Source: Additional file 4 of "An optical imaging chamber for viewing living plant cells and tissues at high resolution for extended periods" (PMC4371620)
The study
The authors describe a liquid perfusion chamber for microscopy of living plant material. A fine steel mesh holds the specimen near the cover glass and separates it from the direct flow of medium. They test the chamber with several Arabidopsis samples.

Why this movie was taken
It tests changing the medium during imaging. A growing root of an Arabidopsis seedling carries 35S::GFP-eIF4A-III (green, a nuclear marker). Propidium iodide (PI, red), a dye excluded from the interior of living plant cells and commonly used to label cell outlines in roots, is injected in quarter-strength MS medium (10 µg/ml), perfused, and later flushed out with fresh medium. Labels printed on the frames give the treatment state (for example "Before", "-PI"). Single panel; spinning disc confocal, 40x oil objective, each frame a sum projection of a z stack. One stack every 5 min, clock 0 to 95 min; scale bar 20 µm. Frames were aligned and rotated.

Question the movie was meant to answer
How do the red and green signals in the root, and the specimen itself, behave when a soluble compound is added to and removed from the chamber during imaging?

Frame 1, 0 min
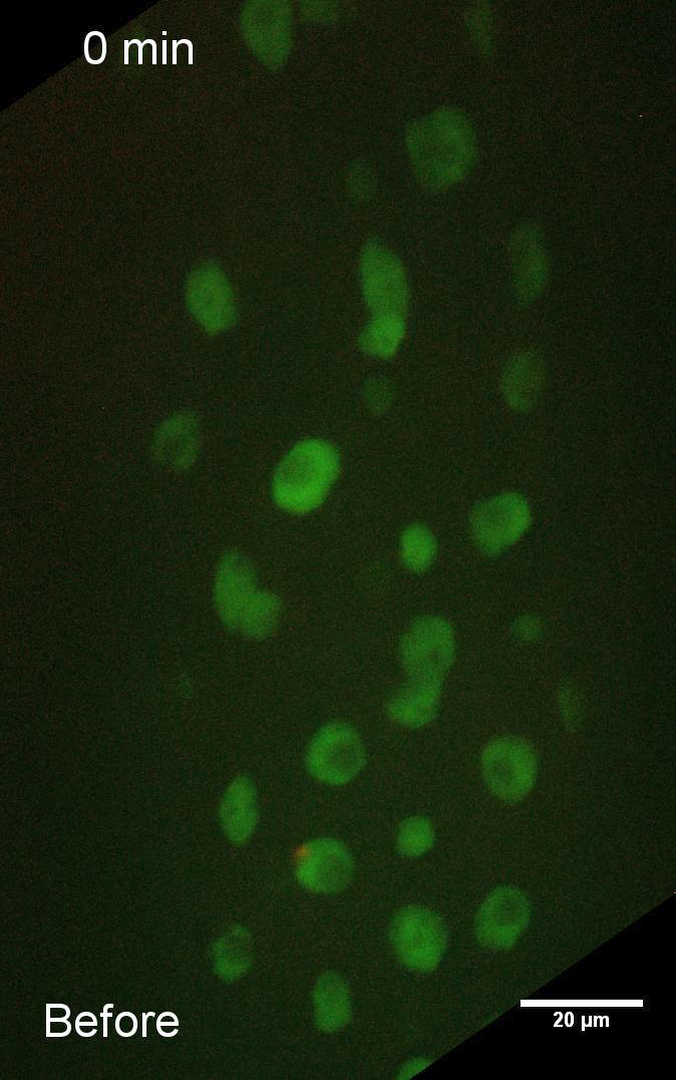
This is a living Arabidopsis root, whose cells sit in lengthwise files, each protoplast sealed by its plasma membrane inside a porous wall. GFP-eIF4A-III marks the nuclei: eIF4A-III is an RNA helicase of the exon junction complex, which is loaded onto mRNA during splicing. In other work on Arabidopsis cells, it occupies the nucleoplasm under normal conditions and shifts to nucleoli and speckles under hypoxia, so its distribution may also hint at stress.

The experiment probes the route from medium to cell surface. PI should diffuse through the walls and bind their negatively charged pectins, while an intact membrane keeps it out. In a dead cell it would reach the nucleic acids and stain the nucleus. Flushing will test how reversible the wall binding is.

Before dye, the root shows no PI-labelled walls, so cell borders are invisible and only nuclei reveal the files. GFP-eIF4A-III fills nuclei up to about 12 µm across, and many have a darker round centre, probably the nucleolus, which fits the unstressed pattern. Joined-looking nuclei probably lie at different depths in the summed stack. The nuclei already leave a faint trace in the PI channel, probably GFP spill-over, so a trace of that strength cannot count as dye uptake. A single brighter speck in that channel beside one nucleus precedes the dye, so it is probably autofluorescence or a particle, not PI uptake.

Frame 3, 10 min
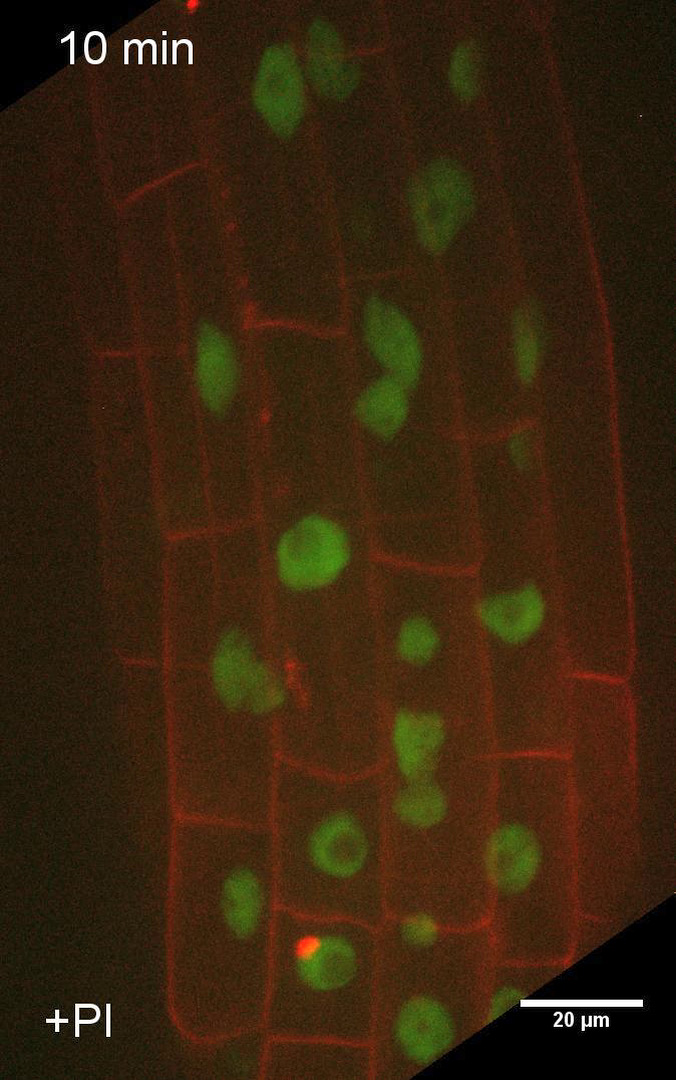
Propidium iodide has reached the cell surfaces and is binding the walls. The outlines are absent at 5 min and clear in the first +PI stack, so the dye crossed the mesh and entered the porous wall space within one 5 min interval. The nuclei stay free of PI and GFP-eIF4A-III stays nucleoplasmic around dark nucleoli, so these membranes remain sealed. The faint haze over cell interiors is probably free dye and out-of-focus wall in the summed stack.

The walls now reveal long files, with shorter cells toward one end, probably the tip side. Nuclei there moved about 15 µm in 10 min, against 9 µm at the far end, so the files are probably still elongating, although nuclei can also shift within cells.

The speck beside one nucleus brightened sharply with dye, so it takes up PI. It is probably debris or a dead fragment at the surface, and autofluorescence alone no longer explains it.

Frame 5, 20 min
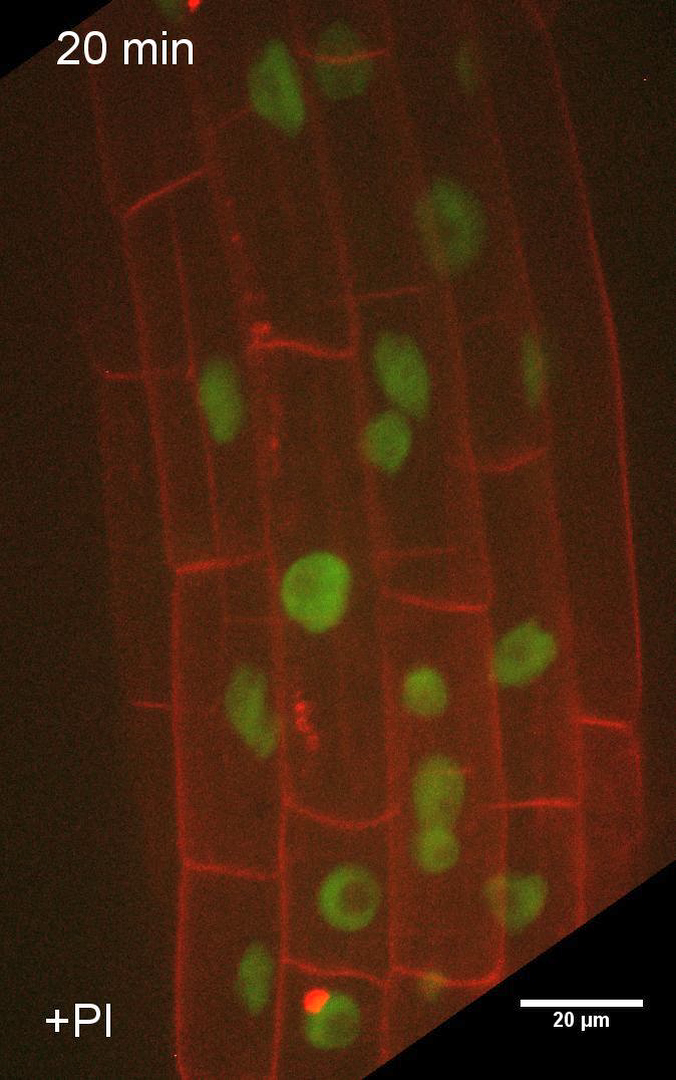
The cells are elongating while PI labelling of their walls strengthens, so the dye has not visibly halted growth. Cross walls now show this directly: one long cell lengthened by about 4 µm (from roughly 74 to 78 µm), and cells in neighbouring files also gained about 6% in 10 min. These gains add up along the file, so walls near the probable tip end moved about 9 µm while those at the far end moved only 1 to 2 µm. Turgor is probably stretching loosened walls, which settles the earlier doubt about nuclear drift.

PI is still accumulating in the walls, and fainter cross walls overlapping the surface cells are clearer, probably as dye reaches deeper walls. Nuclei remain free of PI and GFP-eIF4A-III stays nucleoplasmic, so membranes look intact. One joined-looking pair of nuclei has separated, supporting overlap at different depths. The PI-positive speck travels with the tissue, so it is probably attached to the root.

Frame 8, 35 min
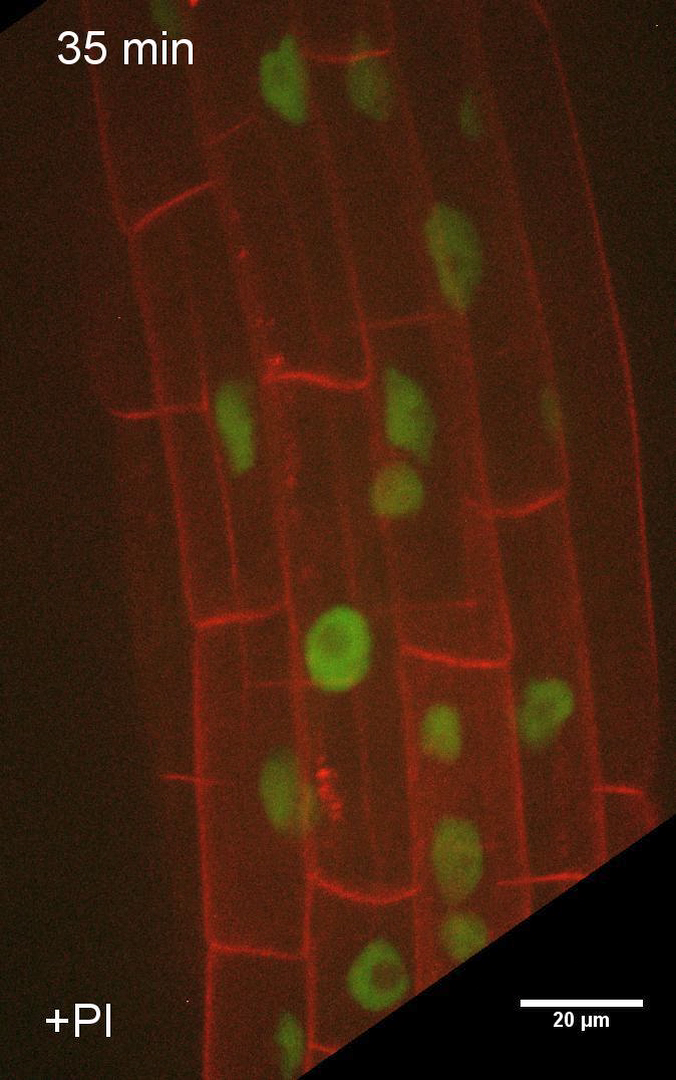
The root keeps elongating at an undiminished rate in PI. The long central cell grew from about 78 to 85 µm, and two cells in a neighbouring file gained about 9% in 15 min, close to the earlier relative rate. Walls near the probable tip end moved about 13 µm while those at the far end barely moved. Most of the tissue did not visibly widen, so growth is strongly directional; in other roots, transverse cellulose microfibrils restrain sideways expansion.

One cell on the flank begins to depart from this. Its outer wall, nearly straight at 20 min, now bows outward just before its tip-side cross wall. In Arabidopsis, hair bulges form at this distal end of the epidermal cell [PMC13596882], so this is probably a root hair starting.

PI signal over the cells has stopped rising and the cross walls gain only another 10 to 20%, so binding is probably nearing a plateau. GFP-eIF4A-III nuclei stay free of PI. The brightest nucleus shows a clear dark nucleolus, probably through rotation or a depth shift, and keeps its mid-cell position. One joined-looking pair separated from about 9 to 13 µm, more than tissue stretch explains, so those nuclei probably also moved within their cells. The PI-positive speck was carried out of view by growth, not cleared.

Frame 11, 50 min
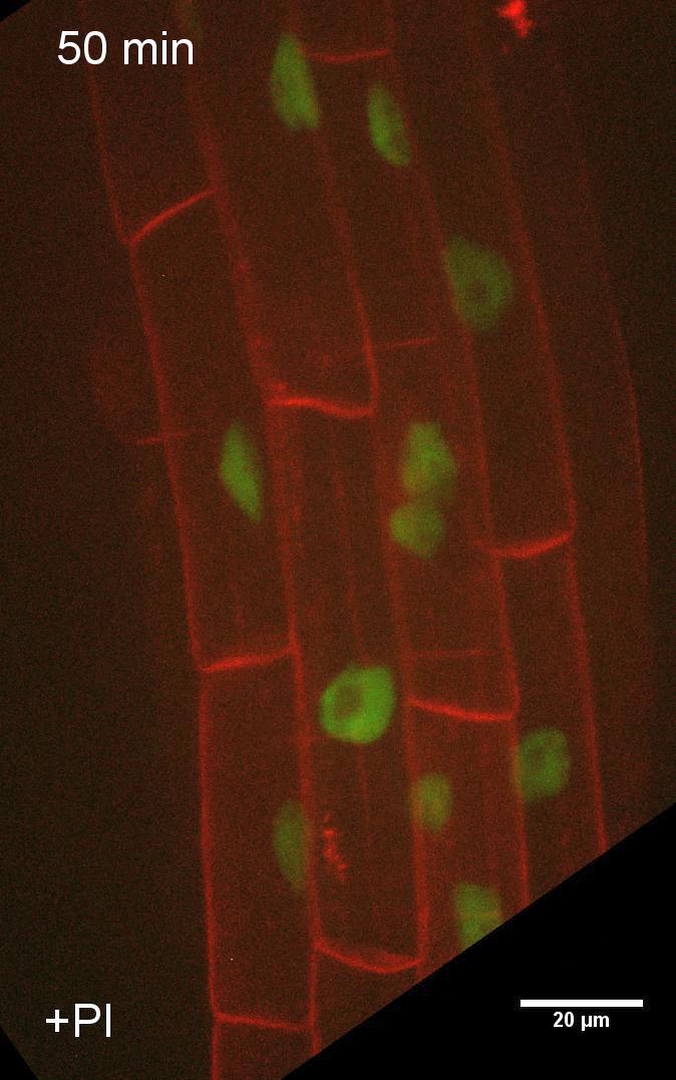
A flank cell is swelling into a rounded bulge, probably a young root hair, while the files keep elongating. By 45 min its outer wall is a dome ending at the tip-side cross wall, reaching roughly 13 to 14 µm from its inner side wall against about 9 µm at 10 min. Wall loosening and turgor probably drive the swelling, and it began with PI present.

The central cell grew from about 85 to 92 µm, and two cells in the adjacent file gained roughly 8 to 9%, almost the same pace, so the dye shows no sign of disturbing growth. Nuclei remain free of PI and GFP-eIF4A-III stays nucleoplasmic, so membranes appear intact.

The nuclei are being moved and deformed while the cells stretch. One drew out a tail and then became compact again, and the overlapping pair drew together by 45 min before parting slightly, against the direction of tissue stretch. Actin and myosin probably drive this, as in other plant cells.

A beaded PI-positive cluster kept its relative position along the growing central cell, so it is probably fixed to the wall rather than carried in streaming cytoplasm. The main cross walls stay strongly labelled. The outer wall of the opposite flank and some overlapping walls fade, and faint nuclei disappear, probably because those layers left the imaged depth, not because PI unbound.

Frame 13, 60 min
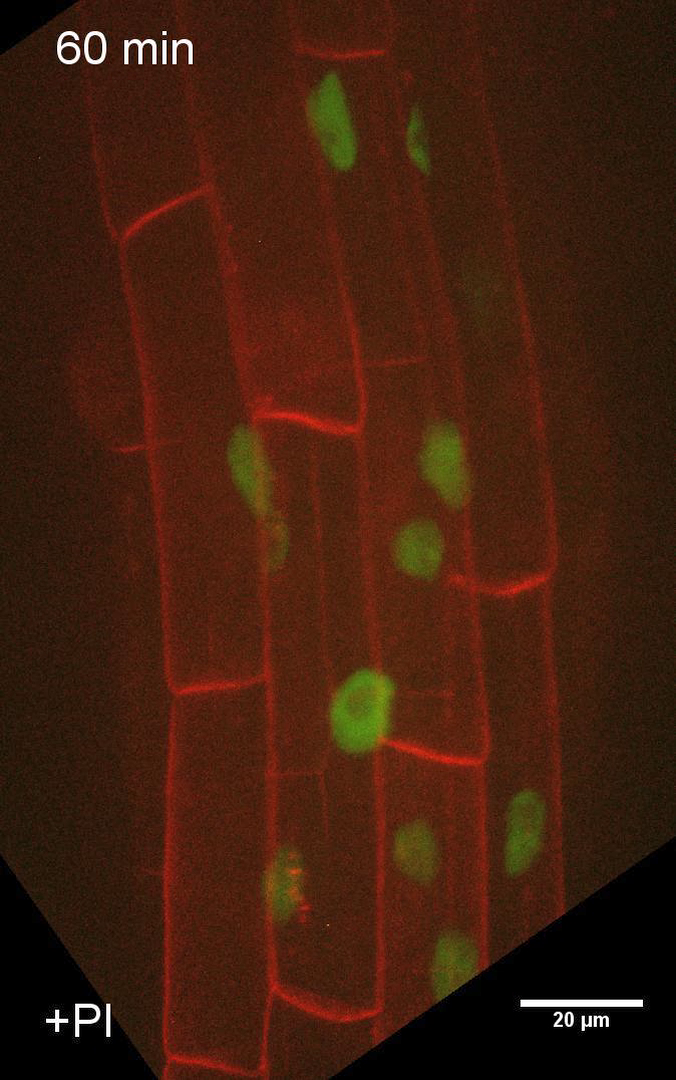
The root cells are still elongating in PI: the central cell grew from about 92 to 97 µm and two cells in the file beside it lengthened by roughly 5%. Walls stay sharply labelled, and GFP-eIF4A-III remains nucleoplasmic.

A second hair site is probably emerging. In the cell ahead of the central cell in the same file, on the side away from the tip, a round PI haze about 20 µm wide builds up just before the tip-side cross wall, as expected if a bulge faces out of the imaged depth. The flank bulge persists with little change in reach.

Between 55 and 60 min, nearly all nuclei shifted by about 3 to 5 µm to the same side of the walls. One now appears across a side wall, and the brightest overlaps another. Nuclei cannot pass walls like this. Surface walls, a deeper cross wall and the beads all kept their mutual positions, which argues against a roll; the root probably sat slightly differently when GFP and PI were recorded. The nuclei therefore probably did not leave their places. An outer wall and one nucleus also fade, probably through a depth change.

The PI-positive beads now overlie a nucleus, so this is superposition rather than nuclear PI uptake. Another nucleus stretched into a dumbbell by 55 min, then appeared as a main body with a fainter lobe; thinning and overlap both remain possible.

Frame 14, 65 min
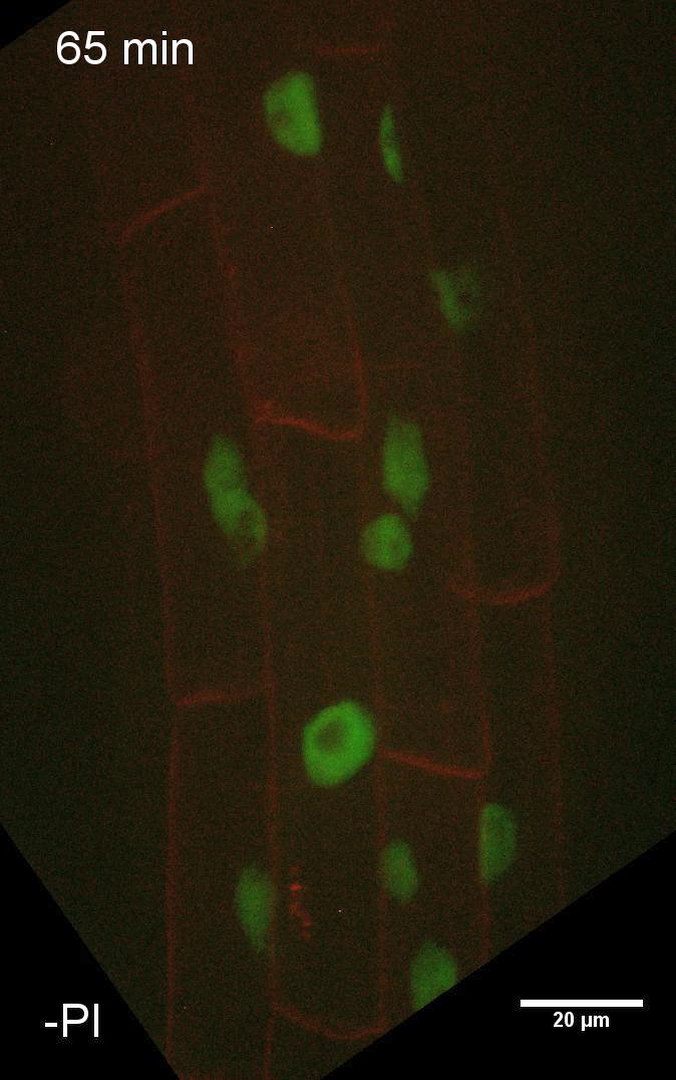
Propidium iodide is leaving the root. Within the first -PI interval, labelling falls in every wall to roughly a quarter to a third of its level, and the haze over the cells and the signal in the surrounding medium fall to about a third. Walls and medium drop together, so bound dye probably exchanges with free dye within minutes; what remains in the walls may partly reflect dye not yet flushed out. The sudden loss after a long steady period argues against bleaching. PI competes with calcium for acidic pectins in other plant cells [PMC5371762], so calcium in the fresh medium may help displace it. The beaded cluster keeps about 70% of its contrast, far more than the walls, so it probably holds PI more tightly.

The nuclei show no retained PI: only the faint trace already present before dye remains in that channel. The nucleus beneath the beads has separated from them, confirming superposition. GFP-eIF4A-III stays nucleoplasmic, with a clear dark nucleolus in the brightest nucleus.

Growth continues, with the central cell reaching about 99 µm. The nuclei shift back by roughly 3 to 6 µm against the walls, undoing the previous displacement, and the faded nucleus begins to reappear. This reversal fits a passing offset between the two recordings better than rolling or nuclear transport. The flank bulge has dimmed along with the walls but is still faintly outlined.

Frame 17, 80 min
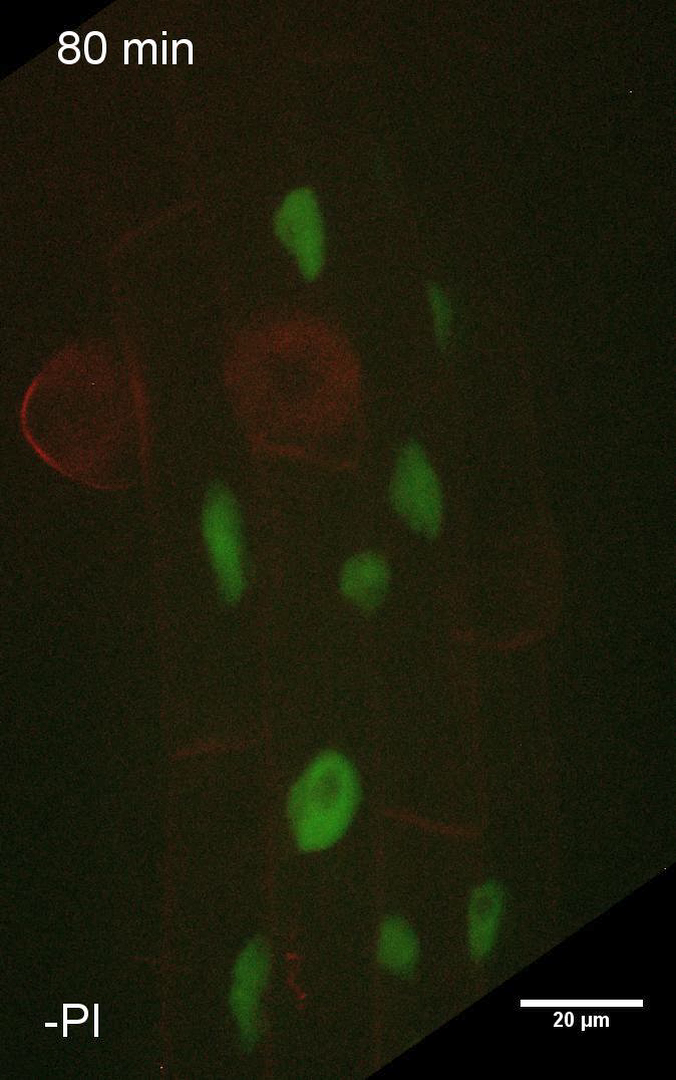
Hair-forming cells are bulging further while the root keeps elongating. The flank dome, already visible in PI, gains a sharp rim by 70 min and seems to jump from about 14 to 18 µm in reach, so a depth change probably brought its widest plane into view. It then advances only about 2 µm in 10 min, consistent with slow bulging. The haze over the central file resolves by 75 min into a PI-labelled ring about 22 µm wide, near the cell's tip-side end. Both sites began before the flush, so removing the dye did not trigger them.

The nucleus in that file closes on the tip-side cross wall by about 14 µm in 15 min, although the cells are stretching. This is probably the nucleus of the bulging cell moving to the hair site; in Arabidopsis it arrives there after the bulge forms, along actin [PMC13596882].

PI fades to about a tenth of its former level in most walls, yet the ring brightens after the dye is gone. Retention alone cannot explain this; more of the bulging wall probably entered the imaged depth. One file cell lengthened by about 7%, so washing has not slowed growth. GFP-eIF4A-III remains nuclear, with no sign of PI uptake. All nuclei shift sideways together at 75 min and back at 80 min, again probably an offset between channels. One paired-looking nuclear profile becomes a single spindle, through reshaping or overlap.

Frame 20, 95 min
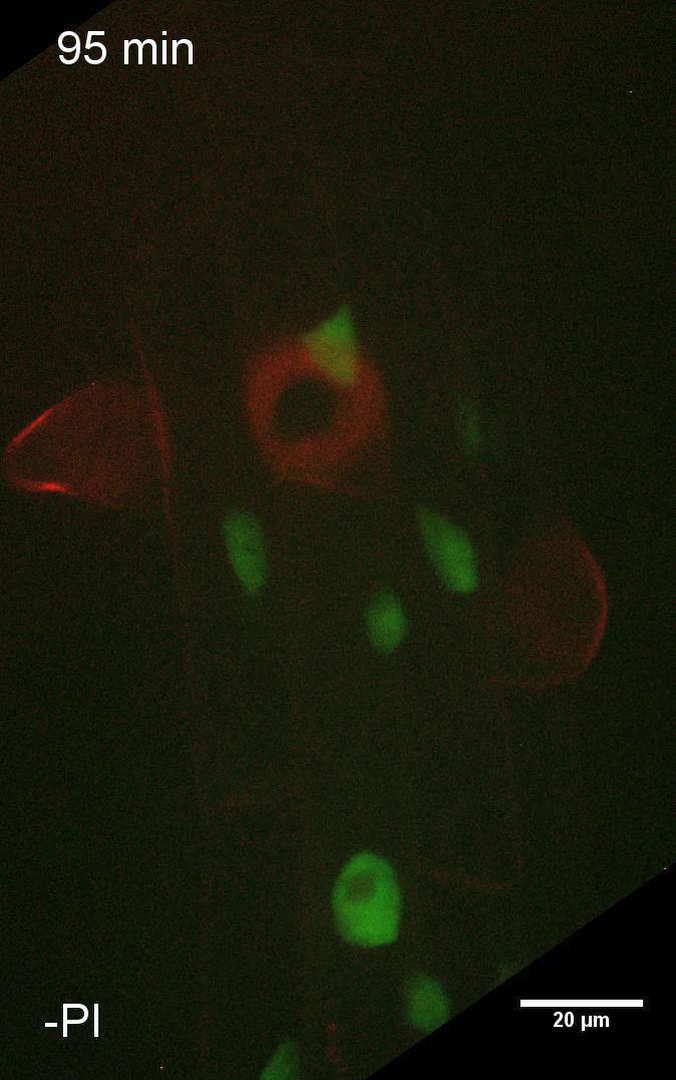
The root hairs are moving from swelling to outgrowth. The flank dome narrows into a cone and its reach from the side wall increases from about 21 to at least 27 µm, where its tip meets the edge of the imaged field, probably as wall expansion becomes focused at the apex. PI stays brightest along its outer rim. Over the central file, the ring's diameter hardly changes, but its centre becomes dark and sharply bounded, as expected if a hair's tip has grown beyond the imaged depth and left its side wall in the sum. The ring's PI signal nearly doubles in dye-free medium, which also fits a longer, edge-on side wall better than fresh binding. A third bulge, barely convex at 80 min, becomes rounded and sharp-rimmed on the opposite flank, though depth may contribute. It lies nearer the probable tip end than the other two, as expected if hairs start later in younger cells.

The nucleus behind the central bulge continues toward it in two steps with a pause or slight retreat between, covering about 14 µm more, and now overlaps the ring's edge. It is probably that cell's nucleus, nearing the growing hair. Overlap alone does not prove entry or PI uptake.

Cell files still lengthen, roughly 9% here, while PI fades from most walls. GFP-eIF4A-III remains nuclear, so washout leaves growth undisturbed.

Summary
The root's walls form a porous path for solutes around membrane-sealed cells. Before dye (0–5 min), GFP-eIF4A-III marks nuclei, often around darker, probable nucleoli. By 10 min, PI labels the walls; signal over the cells nearly levels off by 20 min, while cross walls strengthen more slowly to 60 min. The first -PI stack, at 65 min, shows an abrupt fall in every wall to about a quarter to a third, followed by further fading to 95 min.

The cells elongate throughout, probably as turgor stretches loosened walls. The central cell grows from about 74 µm at 10 min to 99 µm at 65 min without visible widening. One cell beside it lengthens by about 0.5% per minute both in PI (10–60 min) and after washing (65–95 min). Nuclei change shape and position. Their shared sideways jumps at 60 and 75 min reverse within 5 min while all walls stay together, so these are probably channel offsets.

Probable root hairs begin in PI: a flank cell bows outward by 35 min and is domed by 45 min, and haze marks a central site by 60 min. By 95 min the dome has become a cone, the central site a ring with a dark centre, and a third bulge, faint at 80 min, is clear on the opposite flank.

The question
The movie answers this clearly for dye exchange and partly for the specimen. PI appears between 5 and 10 min, reaching about 70% of its later level. Between 60 and 65 min about two-thirds of it leaves the medium and most wall signal goes, with the rest fading over the next 20 to 30 min. The chamber therefore delivers and largely removes a compound within about one frame interval. The beads hold residue longest among the older structures. GFP-eIF4A-III stays nuclear without evident PI uptake; individual nuclei dim, vanish or return, probably through depth changes. The root survives and grows under PI (20, 50 min) and after washing (95 min). Offsets and depth changes occur near the exchange but also later, so the exchange need not cause them. One root without a mock exchange cannot exclude subtle effects on growth.

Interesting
1. Hair walls brighten between 75 and 95 min in dye-free medium while ordinary walls fade. The likeliest cause is geometry: a lengthening hair adds edge-on wall to the summed stack. Dye moving from other walls to newer, more charged pectin is possible; confidence is low. Depth-resolved washout with a second pectin probe or pectin methylesterase inhibition would test this.

2. A nucleus closes on the central hair site by almost 30 µm between 65 and 95 min and overlaps its rim at the end. It follows the bulge rather than preceding it, as reported for Arabidopsis hairs, where actin drives this movement [PMC13596882]. Movement is fairly certain; cell identity and entry are not. Faster z stacks with membrane and actin markers, then latrunculin treatment, would test it.

3. Three hair sites appear in sequence, and the one nearest the probable tip end appears last. Two begin before dye removal, so the flush did not trigger them, and normal development probably explains the order. Whether PI or the flush alters hair timing remains open; mock exchanges with an early ROP marker would separate these.

